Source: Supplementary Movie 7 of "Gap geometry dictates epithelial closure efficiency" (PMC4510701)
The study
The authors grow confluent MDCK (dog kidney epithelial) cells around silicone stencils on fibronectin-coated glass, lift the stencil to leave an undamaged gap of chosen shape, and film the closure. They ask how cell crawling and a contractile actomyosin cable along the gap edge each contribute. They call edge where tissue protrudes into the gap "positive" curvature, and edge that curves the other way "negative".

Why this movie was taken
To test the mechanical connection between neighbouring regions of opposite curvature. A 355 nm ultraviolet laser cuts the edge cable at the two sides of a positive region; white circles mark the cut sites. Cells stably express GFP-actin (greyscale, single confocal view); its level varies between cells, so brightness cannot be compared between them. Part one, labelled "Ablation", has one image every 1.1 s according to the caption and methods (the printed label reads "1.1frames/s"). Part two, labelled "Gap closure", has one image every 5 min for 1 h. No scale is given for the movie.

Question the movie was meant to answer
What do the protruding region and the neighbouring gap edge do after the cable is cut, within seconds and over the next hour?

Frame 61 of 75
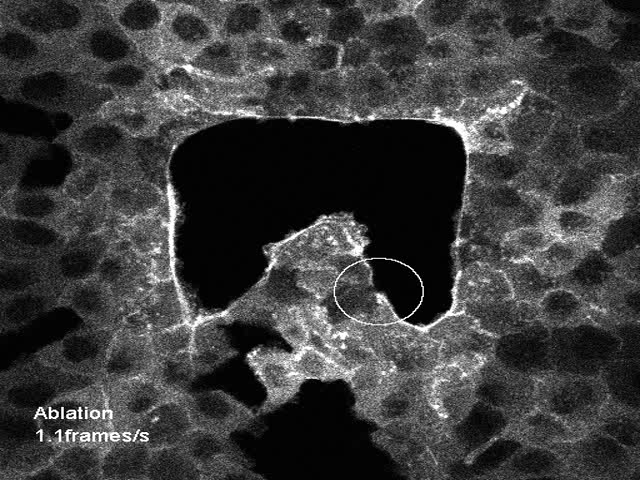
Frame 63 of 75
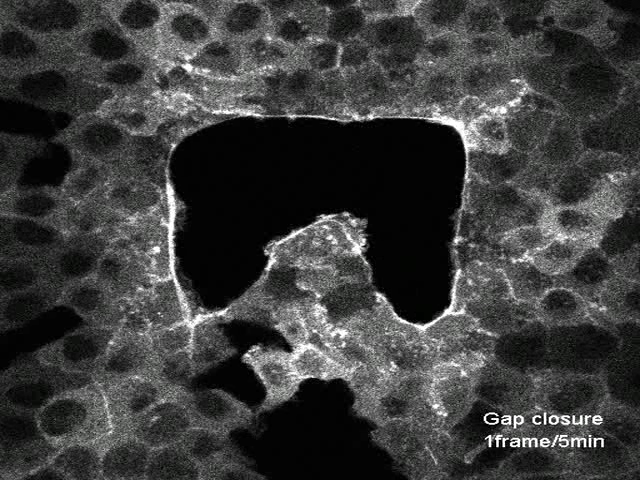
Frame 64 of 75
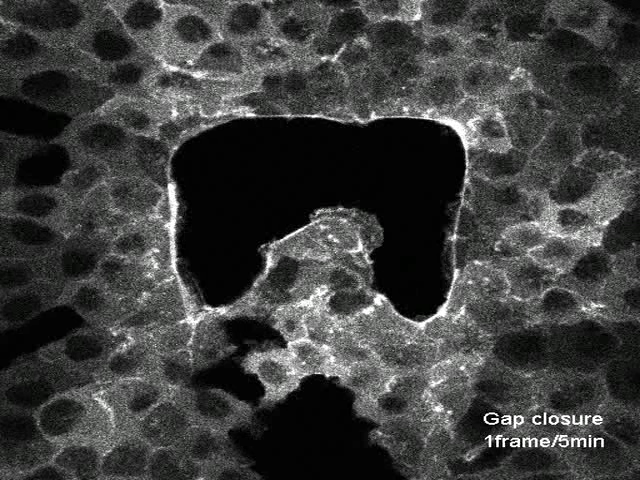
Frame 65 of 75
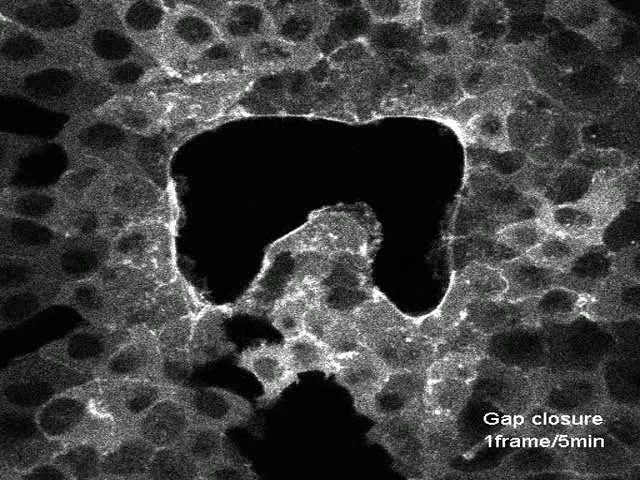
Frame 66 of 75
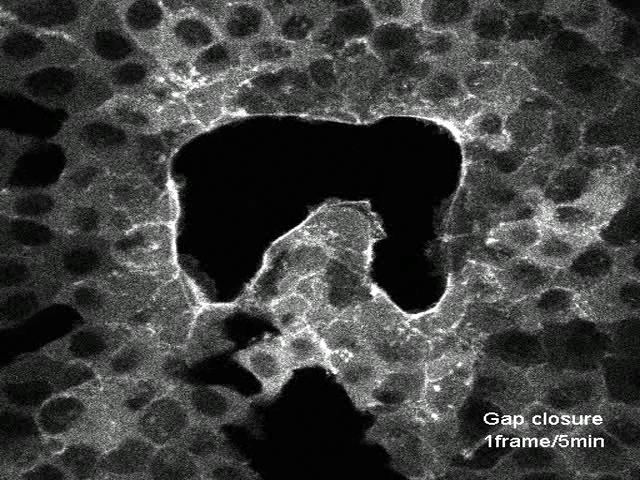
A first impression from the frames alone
The first surge of crawling is one-sided and coincides with collapse of an internal actin bundle. Seen: within one 5-min interval a broad ruffled lamellipodium spreads from the tip corner on the second-cut side. The actin bundle inside that corner becomes a short kinked remnant and then a spot. The other shoulder keeps a straight actin line and barely advances. Inference: loss of flank anchorage slackened this bundle and locally released branched-actin protrusion, so restraint may act within part of a cell. The side cut earlier had more time to recover, which may explain the asymmetry. A focus change is also possible.

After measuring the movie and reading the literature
One-sided tip surge follows a pre-existing ruffle
In one filmed gap, one corner of the protruding tip spreads about six times more than the other within five minutes of the laser cuts while an actin bundle there disappears, but that corner was already the ruffled one before any cut and the bundle was undisturbed for up to 13 seconds after the second cut, so the movie does not show that the cut released it.

What cannot be tested comes first. This is one tip, cut in one order, with no sham or uncut tip filmed at the same pace and nothing recorded between frames 63 and 64. Whether the cut caused the surge is therefore untested.

What is seen. In the first five-minute step (63 to 64) the half of the tip facing the second cut gains 814 square pixels and the other half 136. Of 25 segments round the gap, this corner moves furthest, 11.4 pixels; the next moves 6.1. In the same step a sharp actin bundle inside the corner, stable through frame 63, becomes a kinked remnant and then a spot. The first reader saw this correctly.

Why the proposed cause is not supported. The reader inferred that loss of anchorage slackened the bundle and freed protrusion there. First, in 1 of 1 tip the corner was already the ruffled one before any cut, while most of the other face was a smooth bright line. Between the two cuts it was also the fastest of the 25 segments. Second, the bundle kept its contrast and stayed straight for up to 13 seconds after the second cut and in the first closure frame, whereas the paper's cables recoil within seconds. Third, the step is not confined to the tip: 12 of 25 segments advance more than 2 pixels, nine of them off the peninsula.

What goes against my reading. Movement rates in the first 15 frames are noisy; an uncut wall shows an equally large rate that vanishes later, so I no longer use them to predict the size of the surge. Early rates correlate with the later step (0.53), but rates between cuts (0.21) and after the second cut (0.36) do so weakly. The corner also quickened after the second cut, though the far half of the tip and an uncut wall did too.

Bundle loss. Actin patterns change across the field in this interval, and a bundle far from the gap is lost as thoroughly. Turnover, with perhaps a small focus change, would suffice. Its order relative to the surge is unknown.

Context. An uncut tip in Movie 2 also shows an off-centre ruffle, by eye. The source paper reports lamellipodia at convex tips with discontinuous cables behind them, and whole-tip advance after these cuts, without comparing sides. I read the event as ordinary crawling by an already polarised tip, about 65% likely. Here the pre-existing front and the second-cut side coincide; only many tips with randomised cut order could separate them.

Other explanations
Contributions overlap, so figures need not sum to 100.
1) Cut two slackens the bundle and frees protrusion locally (first reader): about 15%. FOR: cut side matches surge side in 1 of 1 event; right tip half speeds up after cut two, 1.98->4.12 px2/frame. AGAINST: the corner was ruffled before both cuts; no kink or slack in up to 13 s after cut two or in frame 63; the left tip half (-0.08->1.52) and uncut right wall (-0.62->1.84) also speed up. Delayed slackening within the unfilmed 5 min is not excluded.
2) General release by both cuts, as the paper claims, expressed where a front already existed: contributor, about 30%. FOR: both tip halves quicken after cut two; tip top and corner are the two largest of 25 steps. AGAINST: 9 of the 12 segments moving >2 px are off the peninsula; no uncut time course.
3) Focus or slice change: contributor to bundle disappearance, about 30%; under 5% for the surge. FOR: field-wide loss of actin pattern, fading spots. AGAINST: the outline moves and fine contrast changes little.
4) Laser or imaging stress causing gap-wide ruffling: about 10%. FOR: walls ruffle. AGAINST: wall lamellipodia also occur in uncut closure (Fig. 2d). No sham.
5) Earlier-cut side had already recovered: about 5%. AGAINST: cuts are roughly 35-40 s apart at 1.1 s per frame and the asymmetry preceded both.

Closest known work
Nearest: PMC4510701 (source, opened). Same gap, tip crawling after cuts, discontinuous cable behind tip lamellipodia, cable weakening as a stimulus for lamellipodia (its ref. 17). Left over as new: only a description, in one tip, that the first advance is one-sided, on the corner already ruffled before cutting. PMC12527913 (opened at passages): MDCK gaps, lamellipodia at convex and bundles at concave edges; no cut like this in the passages read. PMC7810754 (opened at passages): lamellipodia with discontinuous cables in MDCK extrusion; different setting. PMC4309897 (opened at passages): laser cuts relax edge cables over non-adhesive gaps, no lamellipodia there. PMC4167701, PMC2535565 (search openings only): single-cell lamellipodium cycles and lamellipodium-lamella dynamics. Reffay et al. on side cables of leader-cell fingers (from memory) was not found in checks: an untested lead.

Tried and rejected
Extrapolating the pre-cut area rate over 5 min (806 px2 against 814 observed) is withdrawn as evidence: uncut edges show equally large frames 1-15 slopes, the segment version predicts about 23 px from frames 1-15 and 8 px from the between-cut rate against 11.4 seen, and it depends on reading the label as 1.1 s per frame. Left-right ruffle index on Movie 2 rejected: dominated by the bright cable; only the visual record is used. Right-pit box in a check gave zeros (inside tissue). Bundle straightness before frame 50 unreliable. Global drift correction not applied: shifts after frame 63 mix tissue flow with drift, up to about 5 px near the peninsula base at frame 64. Gap area in frame 62 is biased by the drawn circle; sector counts stop at y=255, and the right-flank segment after cut two may include the circle. Movies 4 and 5 are cropped or coarse at the tip.

